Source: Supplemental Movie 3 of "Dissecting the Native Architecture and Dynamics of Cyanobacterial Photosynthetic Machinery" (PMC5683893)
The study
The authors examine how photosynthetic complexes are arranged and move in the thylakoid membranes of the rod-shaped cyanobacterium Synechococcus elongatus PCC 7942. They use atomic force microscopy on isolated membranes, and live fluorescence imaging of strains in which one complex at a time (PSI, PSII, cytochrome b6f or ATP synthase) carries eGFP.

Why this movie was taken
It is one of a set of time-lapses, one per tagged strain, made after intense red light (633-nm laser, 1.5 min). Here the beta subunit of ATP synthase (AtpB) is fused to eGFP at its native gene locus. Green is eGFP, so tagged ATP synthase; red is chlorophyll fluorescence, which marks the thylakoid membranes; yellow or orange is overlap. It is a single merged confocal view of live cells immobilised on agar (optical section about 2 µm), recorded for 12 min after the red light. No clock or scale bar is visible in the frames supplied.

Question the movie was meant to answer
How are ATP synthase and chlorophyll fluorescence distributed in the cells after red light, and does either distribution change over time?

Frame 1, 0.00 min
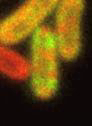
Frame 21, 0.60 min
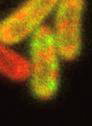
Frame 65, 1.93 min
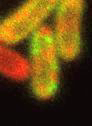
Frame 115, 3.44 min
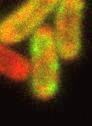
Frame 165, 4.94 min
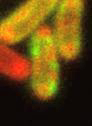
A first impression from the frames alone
Chlorophyll fluorescence becomes polar in all four cells, most clearly in the cell without eGFP. Frames: the eGFP-free cell starts with a brighter rim and dimmer centre. By about 4-6 min it has a broad, filled bright region just inside the pole, which persists to the end. The tagged cells' visible poles also become chlorophyll-richer on a similar schedule, whatever their orientation or AtpB pattern. My earlier measurements put the gain at about 12-18%, mostly in the first 7-8 min, with little whole-cell change. Knowledge: room-temperature chlorophyll fluorescence comes mainly from PSII, and intense red light is reported to mobilise PSII in this species. Inference: PSII or phycobilisomes may collect near the poles, or fluorescence yield may rise there because antenna energy is quenched or used less. The repeated scanning light could drive the change as well as the earlier red light. Focus drift or tilt could fill one pole, but fits four differently oriented cells less well. The background does not predict polar gathering.

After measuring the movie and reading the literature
Poles glow redder in minutes after red light
In the minutes after intense red light, the red chlorophyll-channel glow rose just inside the ends of these photosynthetic bacteria at all 18 poles measured (12 cells, three strain movies), but not in the same way at 10 poles of 5 cells in two movies without red light; what moves or brightens is unknown.

Synechococcus elongatus wraps its photosynthetic membranes around the cell as concentric sleeves, and chlorophyll fluorescence normally outlines them as a rim. The two no-red-light movies show this throughout: in 5 cells the zone inside each pole stays dimmer than the body (pole/body 0.74-0.95).

The cause cannot be tested here. No cell is shown before and after red light, scan doses are not documented as equal, and there is no z-stack, lifetime or phycobilisome channel.

What is seen is this. After intense red light, the subpolar zone brightens at 5/5 measurable poles here, 7/7 in the PSI movie and 6/6 in the cytochrome b6f movie: 18/18 poles on 12 cells. Absolute pole red rises 3-18%, against -6 to +2% at 10 control poles. The margin is thin. When expressed relative to the body, 4 of 18 treated gains fall inside the control range, and the ATPase control ratios also creep up 0-6% because the body dims. The PSII movie is not a clean repeat.

The first reader was right about the polar gain in all four cells, but not about its being clearest in the eGFP-free cell. That cell has the highest ratio and the smallest relative gain (+10%), partly hidden by clipping, and its pole is already filled in the first 30 frames. Most of the filled shape therefore predates the movie; what follows is brightening and inward spread, half complete within 2-6 min.

Red does not simply copy the tagged membranes: late red is more centre-filled than eGFP at 15/15 tagged treated poles and 0/8 tagged control poles. But green is not independent everywhere. In cytochrome b6f its pole/body ratio rises at 5/6 poles and its change correlates 0.48 with red.

Which pigment is responsible is open. Red and eGFP changes correlate best in the PSII movie (0.84), favouring PSII movement, but one moving patch dominates, and at the other end of that cell red rises while PSII-eGFP falls. Freed phycobilisomes, a local yield change and membrane bending all remain possible.

The paper reports chlorophyll in localized zones after red light and cites earlier work. Its Figures 8E and 8G visibly show redder poles at 12 min, but the passages I read and the kymographs follow the green spots. I could not open the 2006 study, see Supplemental Figures 8-9, or open Figure 7. This is most likely a polar, gradually growing case of a known response, real but modest.

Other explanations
1. Scanning light, alone or together with the earlier red light: about 12%. Against: ATPase and cyt b6f movies without red light, also 12 min long, show no common pole gain. For: scan power and frame interval are not stated to be equal, and frame counts differ (162 and 200, against 400 for this movie).

2. Focus drift or tilt: about 5%. Against: differently oriented poles rise together, outer edges stay put, and red becomes more centre-filled than green. For: no z-stack; green pole/body also rises at 5/6 b6f poles and by 12% at one pole here. In-plane drift reaches 0.15 px (PSI) and 0.25 px (ATPase control) in other movies.

3. Difference between fields or preparations rather than treatment: about 4%. Treated and control cells are different cells.

4. Display scaling, clipping, compression or body bleaching: about 4%. Clipping hides the effect in this movie, and the PSI movie has none. Body red changes +2 to -8%, which inflates some ratios, but absolute pole red still rises 3-18%.

5. eGFP tag or bleed-through: not enough as a sole cause, because the one treated eGFP-free cell rises (n=1). The one control eGFP-free cell gave +6 and 0%.

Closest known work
Nearest paper opened: PMC5683893 (the source). Same species and treatment, Chl in 'localized zones'. Left as new: the consistent polar site, the gain over minutes, its presence in one untagged cell, and the contrast with controls.

Nearest paper overall, NOT opened: Sarcina 2006, PMC1356551 (not in the open collection). As cited in the source and in PMC4949578, intense red light mobilises Chl fluorescence, likely PSII, and moves it into distinct regions in this species. If its figures show poles, little is new.

PMC4949578 (opened): FtsH2 zones in Synechocystis, linked to Sarcina's regions as possible PSII repair zones. Different species; no polar Chl gain in the passages read.
PMC8154081 (opened): S. elongatus lifetime imaging; PSI/PSII heterogeneity whose position is stable over about 30 min. No intense red light or polar gain in the passages read.
PMC7693714 (opened): Synechocystis microdomains stable over minutes, changing over hours to days.
PMC8393233 (opened): Synechocystis high light; phycobilisome decoupling mainly after 30-120 min, later than here, which counts against the phycobilisome reading.

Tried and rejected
- Drift and outline change: no support in this movie.
- Duplicate frames removed before the polar ratios were measured; clipping checked.
- Midcell boxes: only about 2-4% red rise.
- PSII movie as a repeat: rejected, since one pole gained 47% red ratio together with 63% green as a bright patch moved in.
- Simple 'green never follows red': rejected because of the cyt b6f results.
- PSI movie measured only to kept frame 270 of 387, as part of a cell is lost later; its gains cover a shorter time than the others.
- A sixth folder, other5, was in /data though I had not opened it. My directory loop printed its mean intensities by accident. Excluded from all further analysis: origin unknown and beyond the five-movie limit.
- Cell outlines were placed by hand and some cells touch or are cut. Regions were chosen after seeing late-minus-early maps, with the same rules for controls. Two treated poles (upper-left here, cell D in PSI) lack a transverse profile.
- Movie identities are inferred from file order.
- The first version of this report quoted control pole/body as 0.77-0.94 throughout; that is the first bin, and the full range is 0.74-0.95. It also left out the 4/18 overlap and the b6f correlation of 0.48.

